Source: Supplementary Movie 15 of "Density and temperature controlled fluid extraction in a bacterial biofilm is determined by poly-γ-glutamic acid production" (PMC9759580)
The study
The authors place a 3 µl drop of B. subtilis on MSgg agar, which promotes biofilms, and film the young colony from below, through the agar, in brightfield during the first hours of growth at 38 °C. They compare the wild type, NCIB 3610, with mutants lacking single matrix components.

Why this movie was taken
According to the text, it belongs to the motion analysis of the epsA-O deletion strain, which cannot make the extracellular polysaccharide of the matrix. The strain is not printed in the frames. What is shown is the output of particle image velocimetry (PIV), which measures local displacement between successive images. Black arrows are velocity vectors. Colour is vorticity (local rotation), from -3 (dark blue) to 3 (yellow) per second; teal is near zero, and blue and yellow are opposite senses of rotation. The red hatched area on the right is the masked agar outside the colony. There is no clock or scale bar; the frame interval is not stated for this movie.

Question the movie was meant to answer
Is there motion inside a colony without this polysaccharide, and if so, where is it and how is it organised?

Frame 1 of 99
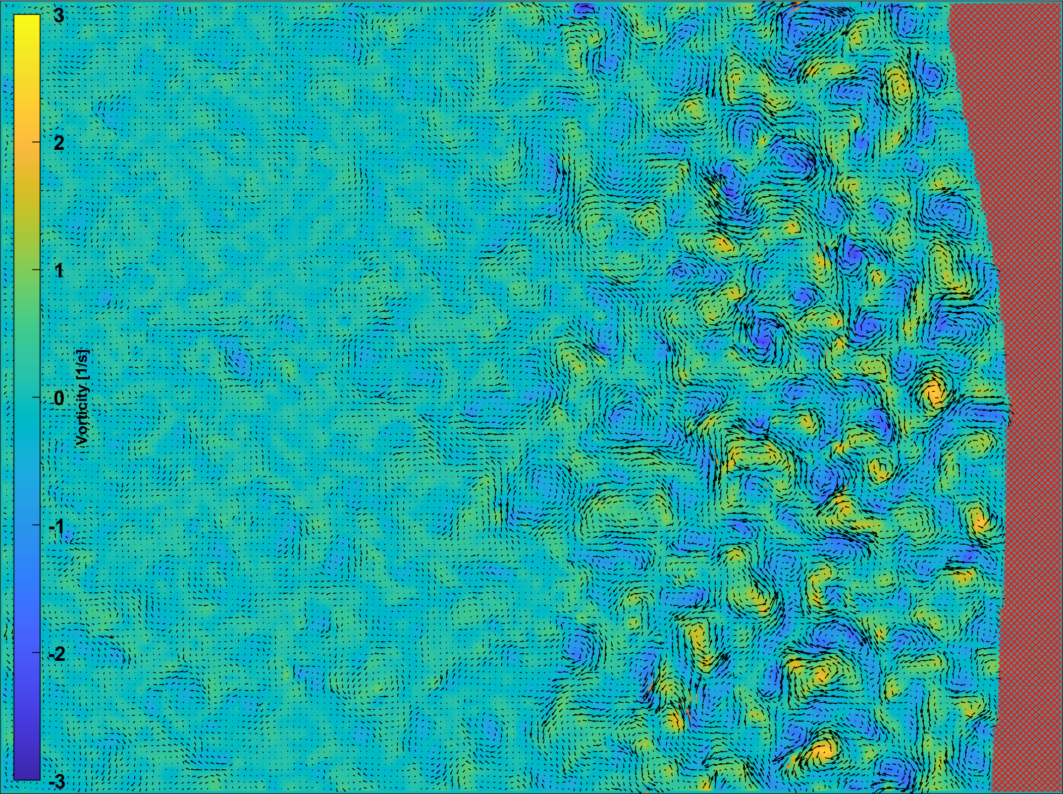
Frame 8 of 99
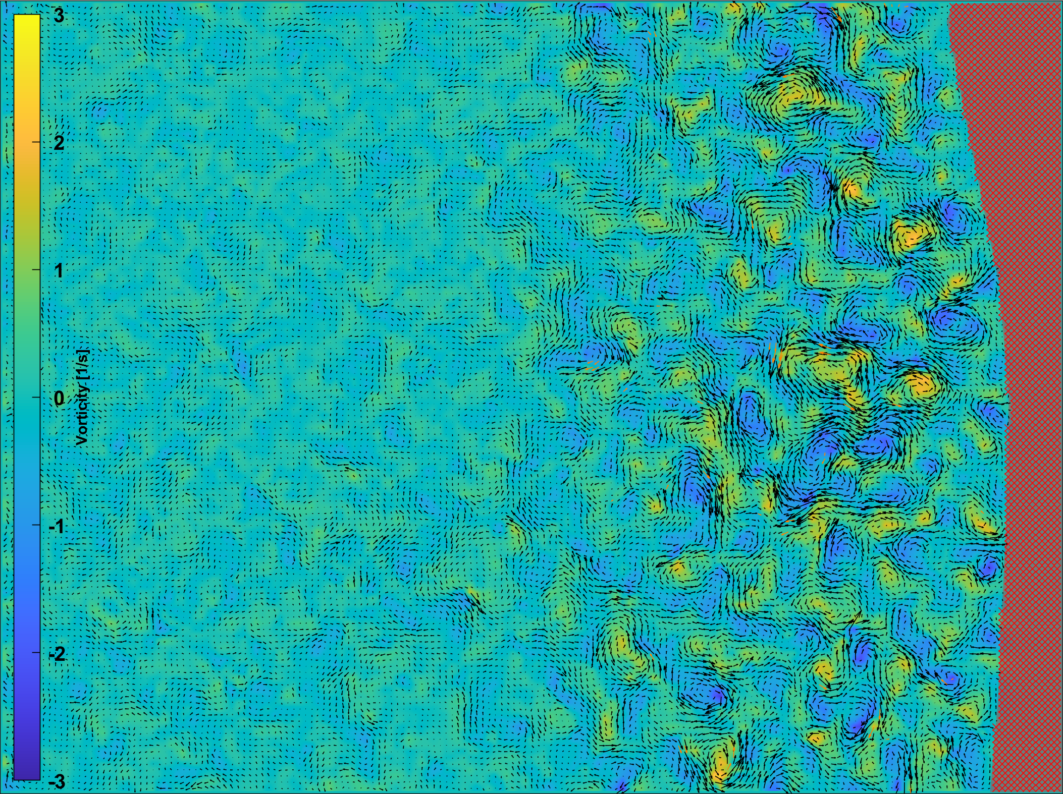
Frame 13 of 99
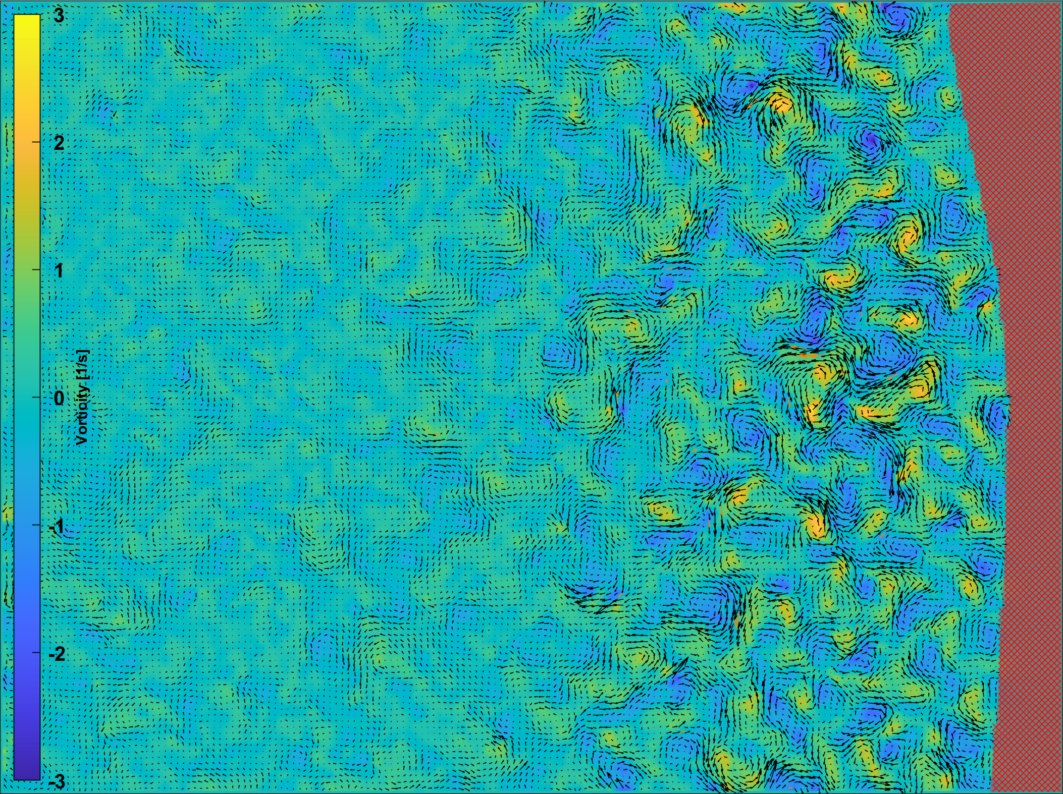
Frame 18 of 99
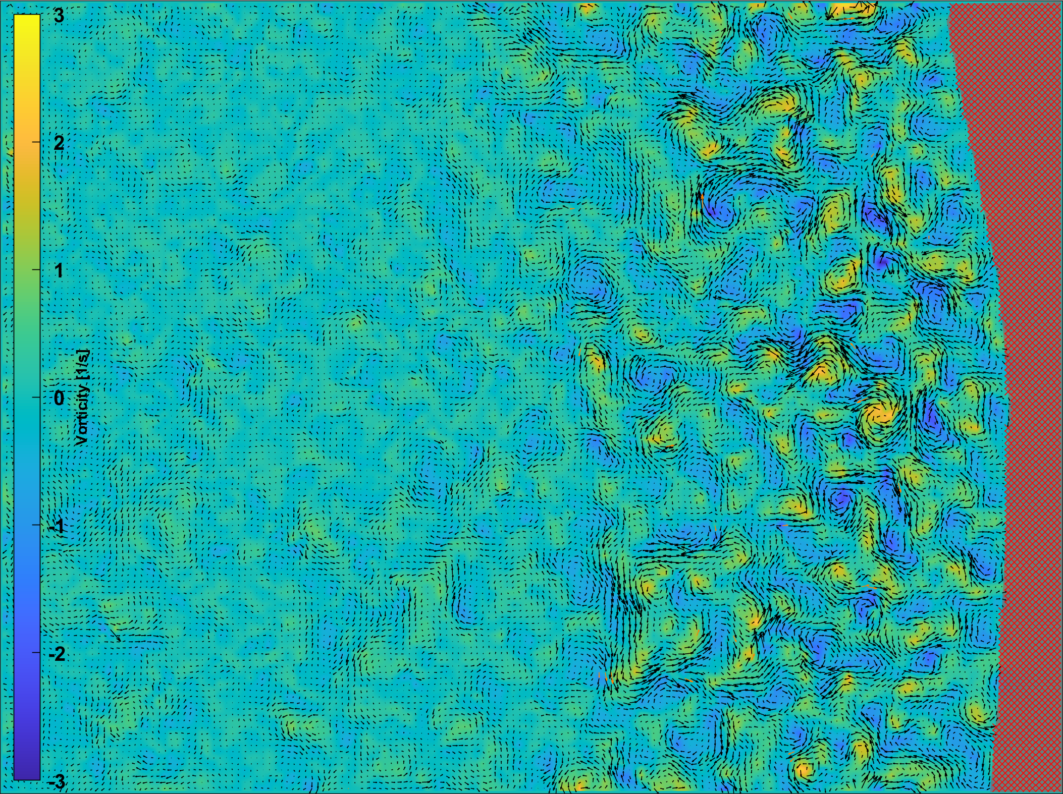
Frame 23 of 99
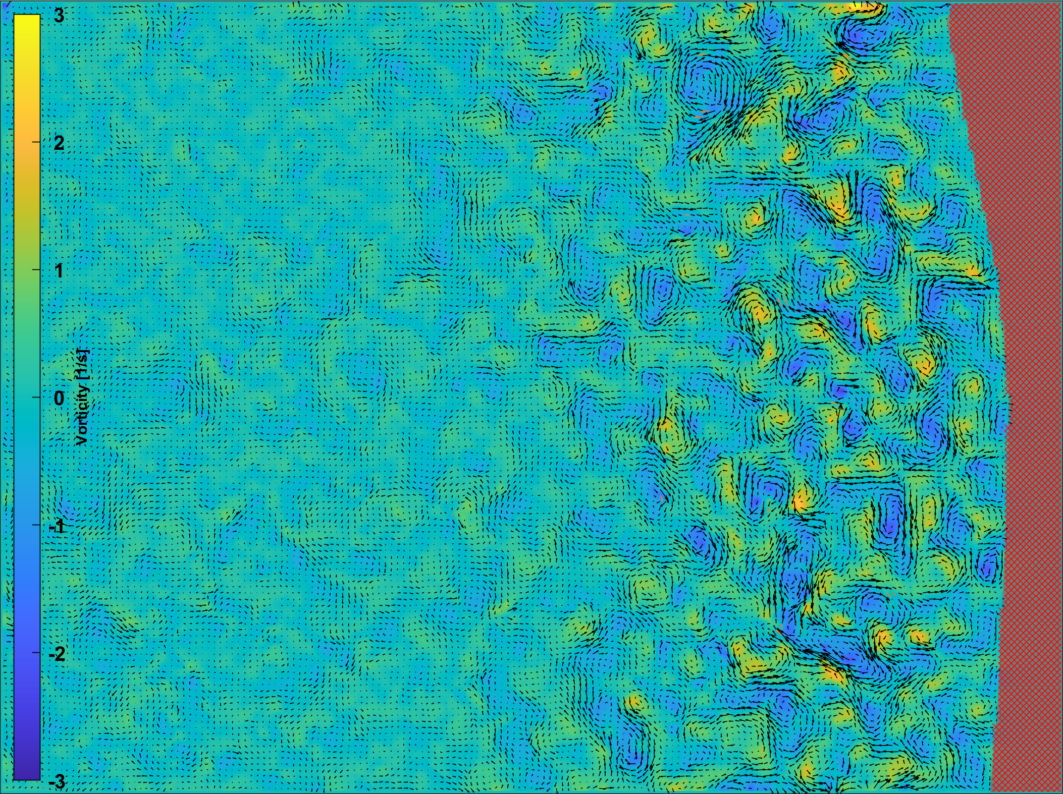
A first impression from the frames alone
One edge site keeps the same rotation sense throughout the movie. Seen: a compact vortex of the same sense is repeatedly present at this place, for example at 1, 6, 9, 35, 52, 57 to 63 and near the end, while mid-band swirls turn over many times. The notes report that displacement measured in unmasked brightfield agrees, which argues against a mask artefact. Inference: a local notch in the edge, a thicker meniscus, an agar flaw or a stuck clump could pin or reseed rotation. Contact sheets omit images, so continuous survival cannot be separated from repeated reseeding.

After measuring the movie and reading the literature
A whirlpool at the colony rim never reverses
In one ten-second film of a young bacterial colony, a swirl site about 20 micrometres inside the edge spins the same way in all 99 images, and five more such patches lie nearby along the rim, while most of the interior flow is forgotten within about two seconds.

What is missing comes first. There is one epsA-O field, lasting 9.9 s; no second mutant film, longer film or depth measurement was tested, and 0 of 2 wild-type recordings reproduce an outer-rim layer. The call budget ended before these or the remaining figures could be opened.

Within that limit the observation stands. About 20 µm inside the lower mid-margin, vorticity has one sign in 99 of 99 images, with smoothed mean 1.10 /s and minimum 0.45. Movie 13 shows the same recording unmasked; my own displacement field matches the decoded one at |r|=0.987. There the site keeps its sense in every frame pair with all four window sizes, after background removal too, and shuffling destroys the signal. The rate is less certain: apparent rotation does not grow fully with frame lag. The swirl makes only 0.8 revolution, and one core is followed from frame 23 onward, not throughout.

The site is not alone. Six of seven never-reversing patches lie 11-32 µm from the edge. Rim vorticity retains 0.34 of its correlation after 5-8 s at 6-18 µm, against about zero beyond 45 µm. Yet only 8.5% of grid points at 6-30 µm never flip, only 1 of 33 tracked rim cores spans the film, and one of 135 cores at 110-160 µm does too.

A boundary layer explains this best, at about 50%. A thin liquid wedge, friction or neighbour locking could cause it; all are untested. Against it, wild-type Movie 4 keeps long memory throughout a slower interior band, so an edge is not necessary. Movie 2 helps partly: memory lengthens at the border of its moving zone, without the plateau. At a speed similar to the mutant rim its plateau is 0.02, which argues against slowness alone, but strain and border differ. A local pin remains possible, because the site is extreme even for the rim; curvature is ordinary and no clump is visible, though edge detection was noisy. A chance tail is also possible.

The paper describes vortices like active turbulence, and I found no lifetimes or rim persistence; Figs 1, 3 and S9 show none. Pillars are known to stabilise B. subtilis vortices, in PMC6203773. What remains new is a natural, unpatterned rim showing fixed-sense sites, seen once. Nothing here ties it to the missing polysaccharide.

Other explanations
1) Local pin at this site (notch, agar flaw, clump), 18%. For: non-decaying correlation, and site mean 2.25 times rim rms; surrogates expect 0.01 such sites in 50 with exponential decay, 0.18 even with a rim-wide plateau (50 sites is my assumption). Against: five other rim patches; ordinary curvature (53rd percentile, but edge detection was noisy), no clump in the mean image. Not excluded.
2) Chance tail of slow decay, no fixed component, 15%. For: 0.29 of 50 never-flipping sites expected with a 1.7 s exponential; film shorter than one turnover; site was selected as an extreme. Against: plateau interval excludes zero at 6-30 µm.
3) Slower or less active cells alone, without an edge effect, 12%. For: Movie 4's slow band, slower rim. Against: Movie 2 at 36-50 µm has speed 3.44 µm/s, like the rim, yet plateau 0.02; different strain and border.
4) PIV, mask or static-pattern artefact, 2%. Against: checks. For: incomplete lag scaling, which affects rate more than sign.
5) Fixed flow of agar fluid, 3%: no test here.

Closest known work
Nearest opened: PMC6203773 (passages). B. subtilis turbulence forms stable vortices of alternating sense among pillars, with vortex persistence times measured. Same: species and persistent rotation. Left as new: a natural colony rim on agar with no imposed obstacle, in one field.
PMC11929451 (opened, passages): small wells hold one persistent vortex, larger ones reverse; closed confinement.
PMC4742889 (opened, passages): theory, friction gives stationary vortex arrays; candidate mechanism.
PMC5440851 (opened, passages): simulated channel vortex lattice.
PMC4613199 (opened, passages): B. subtilis swarm vorticity, including the advancing edge; no lifetime against edge distance in passages read.
Not opened: PMC9637202 (active boundary layers, seen only in the reference list of; could be nearer), PMC8112864 (abstract opening only).

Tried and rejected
Rejected: mask or colour artefact, static pattern, unique site. Time reversal flips the sign exactly, but this is automatic for cross-correlation and is not evidence. Median core drift is limited by the 8 px grid and is not used. Corrections to my first version: I had said neither wild-type film shows long memory; Movie 4 does, inside its band. I had offered sign alternation as support; it lacks a mid-band control. 'Swirls tend to keep their place' was too wide, since only 8.5% of rim grid points never flip. Missing tests that could not be run (one call left): a second epsA-O film, a longer film, depth or thickness, speed-matched comparison within one field, mid-band control for alternation, unopened figures.

